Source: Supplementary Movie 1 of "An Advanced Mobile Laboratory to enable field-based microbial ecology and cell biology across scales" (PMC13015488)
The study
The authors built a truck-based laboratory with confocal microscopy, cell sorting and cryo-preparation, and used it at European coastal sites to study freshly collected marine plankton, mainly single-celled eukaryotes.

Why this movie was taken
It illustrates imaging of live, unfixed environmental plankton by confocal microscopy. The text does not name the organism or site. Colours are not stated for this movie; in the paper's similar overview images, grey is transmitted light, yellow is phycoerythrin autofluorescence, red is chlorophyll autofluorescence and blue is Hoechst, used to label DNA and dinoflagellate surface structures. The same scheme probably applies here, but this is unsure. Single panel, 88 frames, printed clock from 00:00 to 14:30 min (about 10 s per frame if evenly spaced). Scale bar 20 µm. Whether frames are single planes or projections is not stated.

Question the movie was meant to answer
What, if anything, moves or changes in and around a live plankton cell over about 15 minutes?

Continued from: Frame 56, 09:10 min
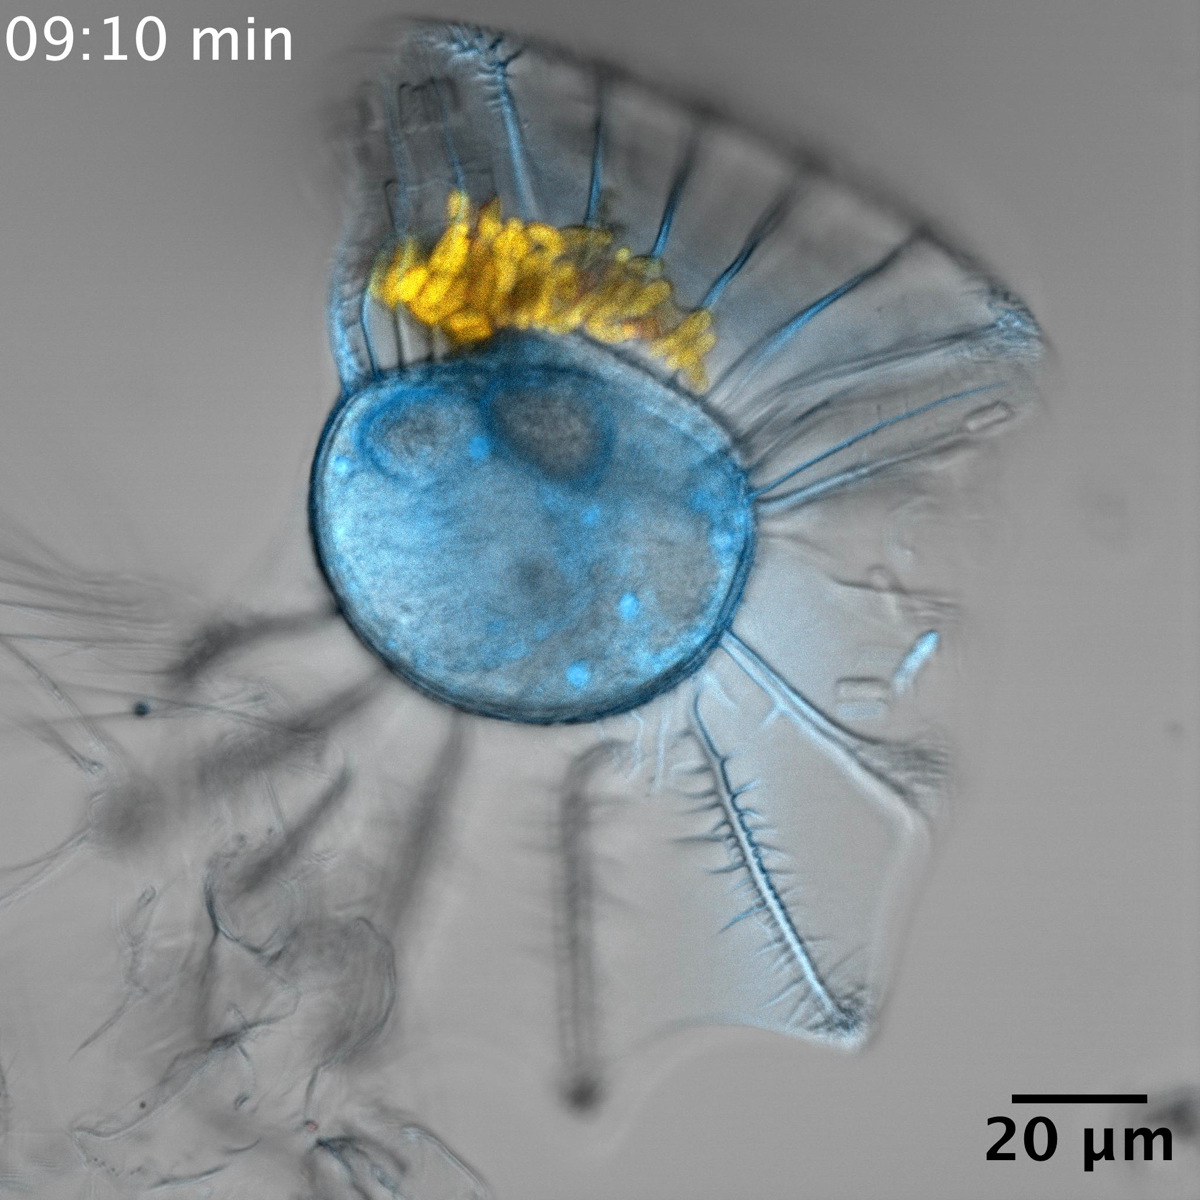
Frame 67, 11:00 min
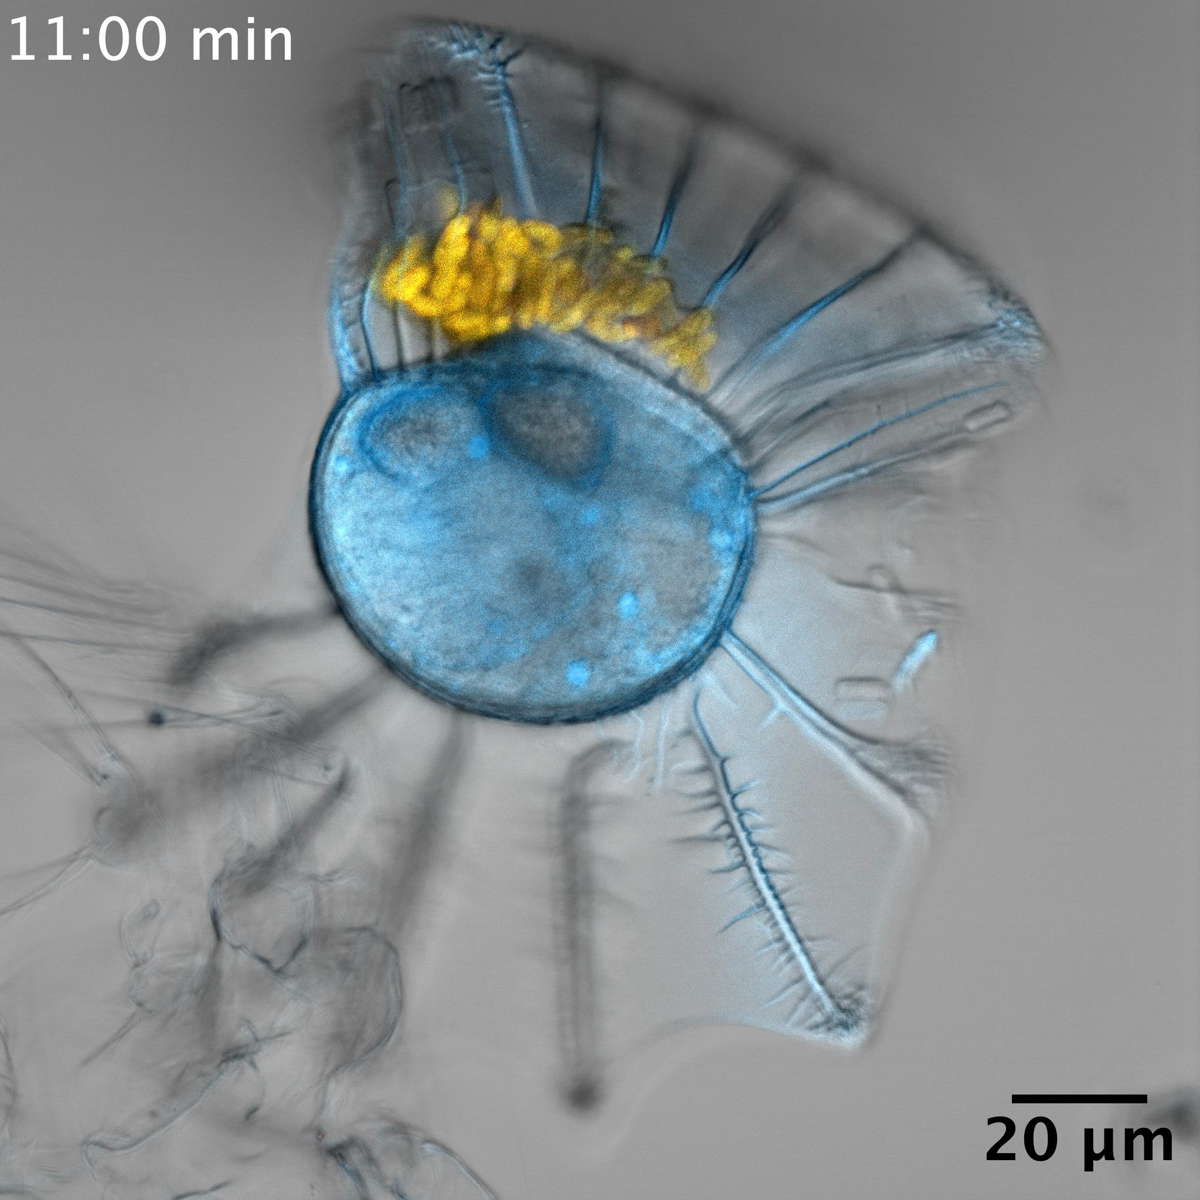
The veil makes its sharpest single slip of the movie so far, between 09:20 and 09:30, when folds beside the sail jump and open into clearer loops. It then becomes nearly still. Its bead keeps moving toward the host but more slowly, covering only about 2.5–3 µm against 6 µm before, and a strand between bead and host becomes distinct. A jerk followed by quiet fits a soft sheet that snags and lets go. Meanwhile another free particle sweeps past the far side of the sail, away from the crown, at about 1 µm/s, so water is moving around the host even while the veil rests.

Among the symbionts, the upright rod that had swung back loses most of its probable phycoerythrin signal, gradually from about 09:50. Its tip leans away again by about 1 µm as it blurs. Bleaching should also dim its neighbours comparably, but most remain bright, so the rod is probably tilting or sinking out of the focal plane. Slight changes in outline elsewhere in the band, and in the nearest crown ribs, mean a small local depth shift could contribute.

The host's vacuole-like compartments and bright bodies hold still, so viability remains unproven.

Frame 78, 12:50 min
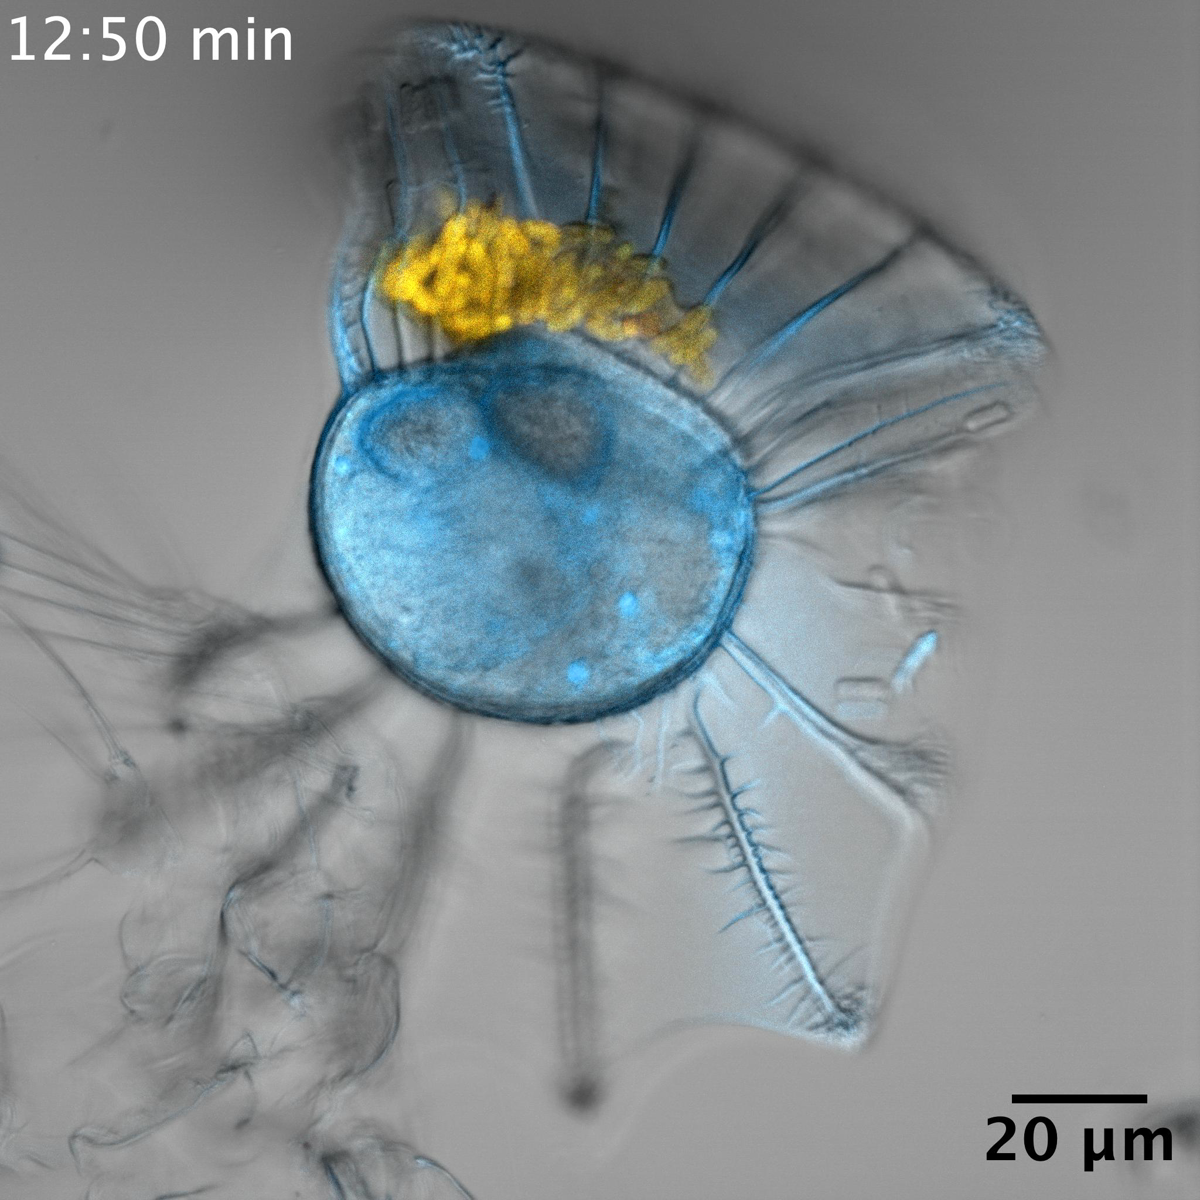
The symbionts are still shifting within the crown, although the nearest ribs barely change. At the end of the band nearest the crown's edge, bright rods part around a narrow slit, which widens into a distinct dark gap by about 11:40. Midway along the band and beyond, several outer cyanobacteria lose probable phycoerythrin signal, about a tenth on that side, yet their rounded outlines remain in transmitted light, so they have neither left nor visibly burst. The band's total signal hardly falls, so bleaching alone would not do this. Tilting out of the confocal plane is likeliest, since fluorescence is collected from a thinner depth than transmitted light.

The veil slips again. Its bead travels another 3–3.5 µm toward the host, but not steadily: more than a micrometre goes in one 10-second step around 11:20–11:30, most of the rest by 12:00, and then it slows and blurs. Weak flow pulling on a sheet that catches and releases fits this stop-and-go motion better than a tether relaxing smoothly.

The host's outline, vacuole-like compartments and bright bodies hold still. Nothing here shows digestion or secretion, and viability remains unproven.

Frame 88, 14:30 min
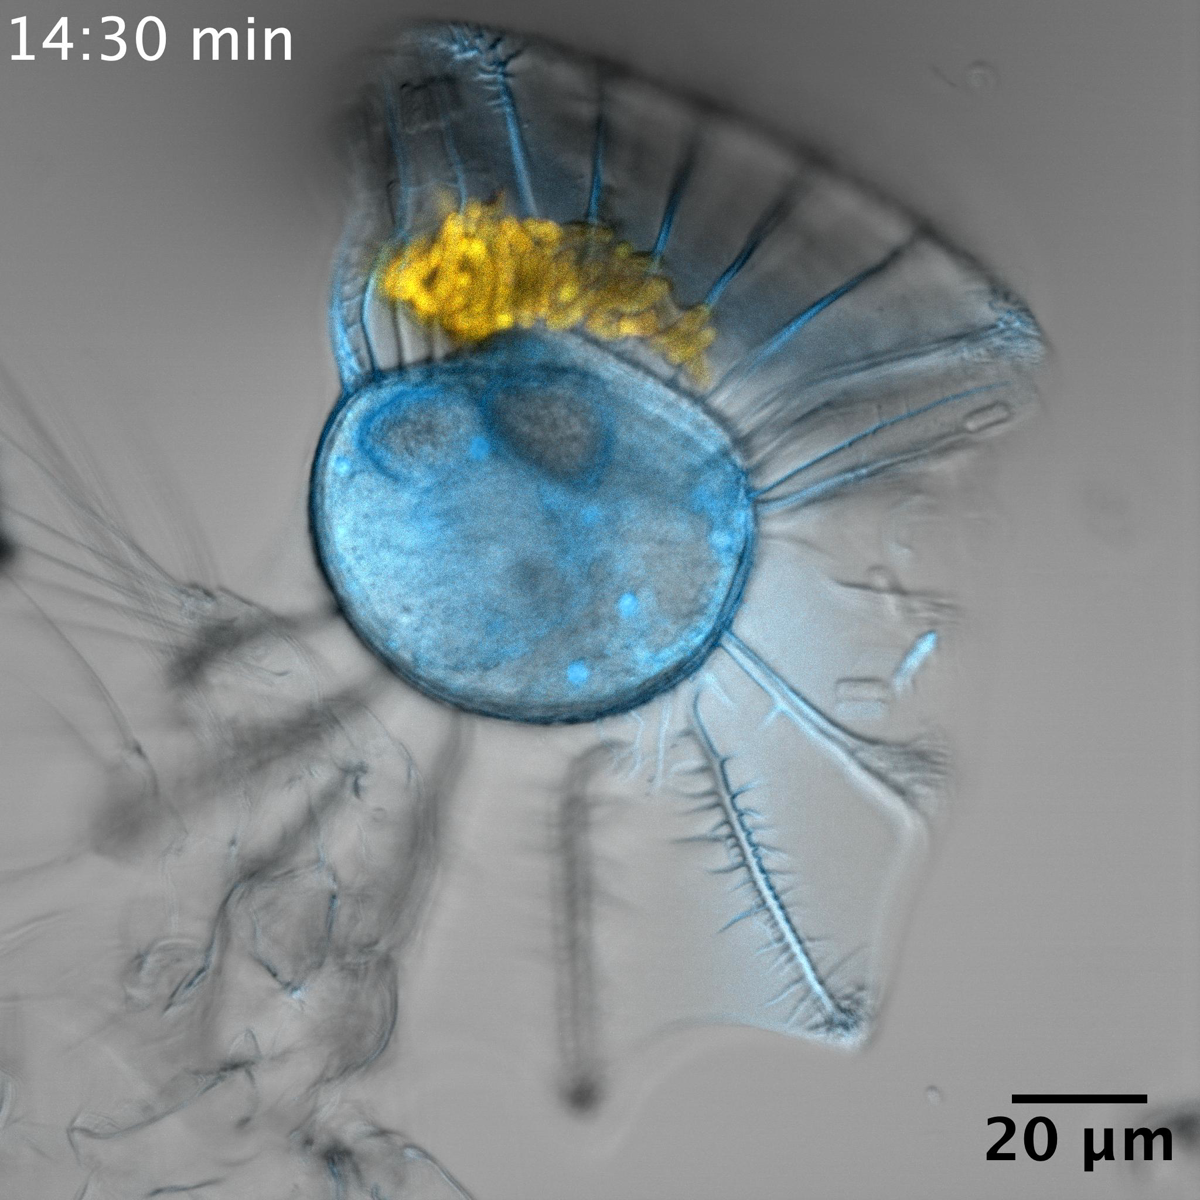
The veil keeps creeping toward the host, and more of it arrives as it does. A second knot on a neighbouring strand moves about 2.5 µm inward, while the bead I had been following fades by about 13:40, probably by leaving the focal plane. The fanned strands become steeper, and a dark, blurred body edges into view at their outer end, perhaps debris caught in the same mucus-like material. On the opposite side of the host, free particles now sweep from the crown past the sail at about 2 µm/s, and one possibly at 5 µm/s, faster than any particle I followed earlier. Local water flow acting on a soft sheet is therefore the best explanation, though pulling by attached debris is possible. A shadow that has slowly deepened over the crown's side may be an overlying object or moving liquid edge, a possible source of the flow.

Midway along the band, some dim cyanobacteria regain probable phycoerythrin signal as compact spots. Tilting or a small focus change explains their dimming better than bleaching or pigment loss.

The host ends as it began, with outline, vacuoles, bright bodies and sail ribs in place, while some crown ribs have crept 1–2 µm, probably by slow tilt or focus change. Over 14.5 minutes it shows structural integrity, but no clear flagellar beating or organelle transport, so its viability remains unproven.

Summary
The cell is almost certainly *Ornithocercus*, a dinoflagellate whose stiff crown of cellulose lists shelters cyanobacteria outside the host. Other work indicates that such hosts lack chloroplasts of their own (PMC11150560) and pass symbionts to daughters (PMC8097063), and they are thought to eat prey; this movie shows neither feeding nor exchange. From 00:00 to 14:30, the host's body keeps its outline, two vacuole-like compartments, bright bodies and sail ribs nearly fixed. Some crown ribs creep 1–2 µm.

The symbionts stay in the crown but appear to shift within it. Parallel rods become a more jumbled cluster mostly in the first minute, when ribs and girdle change too, so much of that is probably the cell settling in depth. Later the ribs quieten but symbionts still change: an upright rod leans about 2 µm by 07:20, swings about 1 µm back by 09:10, then leans again and loses probable phycoerythrin signal by 11:00. Loose packing and tilting explain this better than division or bleaching.

Beside the sail, a soft, probably mucus-like veil moves most, and in jerks: 02:20–03:10, around 05:30, 08:00–09:30 and around 11:25. Its bead drifts outward until about 07:20, then is drawn some 6 µm inward by 09:10 and more slowly afterwards. Free particles pass the sail at about 0.1–0.4 µm/s from 06:30, 1 µm/s by 10:00 and 2 µm/s or more at the end. Water flow pulling on a sheet that snags and lets go probably explains both.

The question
The movie answers this partly. It clearly shows movement around the host: the veil changes in every interval, its bead reverses between 07:20 and 09:10, and particles sweep by fastest after 14:00. Symbionts also rearrange, although depth changes obscure how much each rod truly moved, most of all before 03:00. The host's body holds still throughout, with no swelling, lysis or clear organelle transport. That shows structural integrity, not life: 10-second sampling could miss a flagellar beat, and no viability marker is described.

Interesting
First, a few symbionts show weaker probable phycoerythrin and relatively more probable chlorophyll signal. One near the far end keeps about twice the band's usual imbalance until about 11:00, so depth alone may not explain it. They could differ in pigment or physiology; confidence is low. Spectral z-stacks followed by single-cell sequencing could separate these.

Second, pale rod- or box-shaped bodies lie on the crown and sail without probable phycoerythrin signal; one rod beside the sail carries probable Hoechst signal. They could be other bacteria, small diatoms or emptied cyanobacteria. I am fairly sure they lack strong pigment in this plane, but unsure what they are. FISH and electron microscopy could identify them.

Third, the veil is soft and bears beads, strands and at least one speck with probable chlorophyll signal, so small algae or fragments may stick to it. Another dinoflagellate, *Prorocentrum*, catches prey in secreted mucus (PMC8921327). Here the veil could be a host secretion or merely adhering debris, and a feeding role is speculative. Lectin staining would test for mucus; adding fluorescent prey and tracer beads, with fast z-stacks, would test capture and separate flow from pulling.

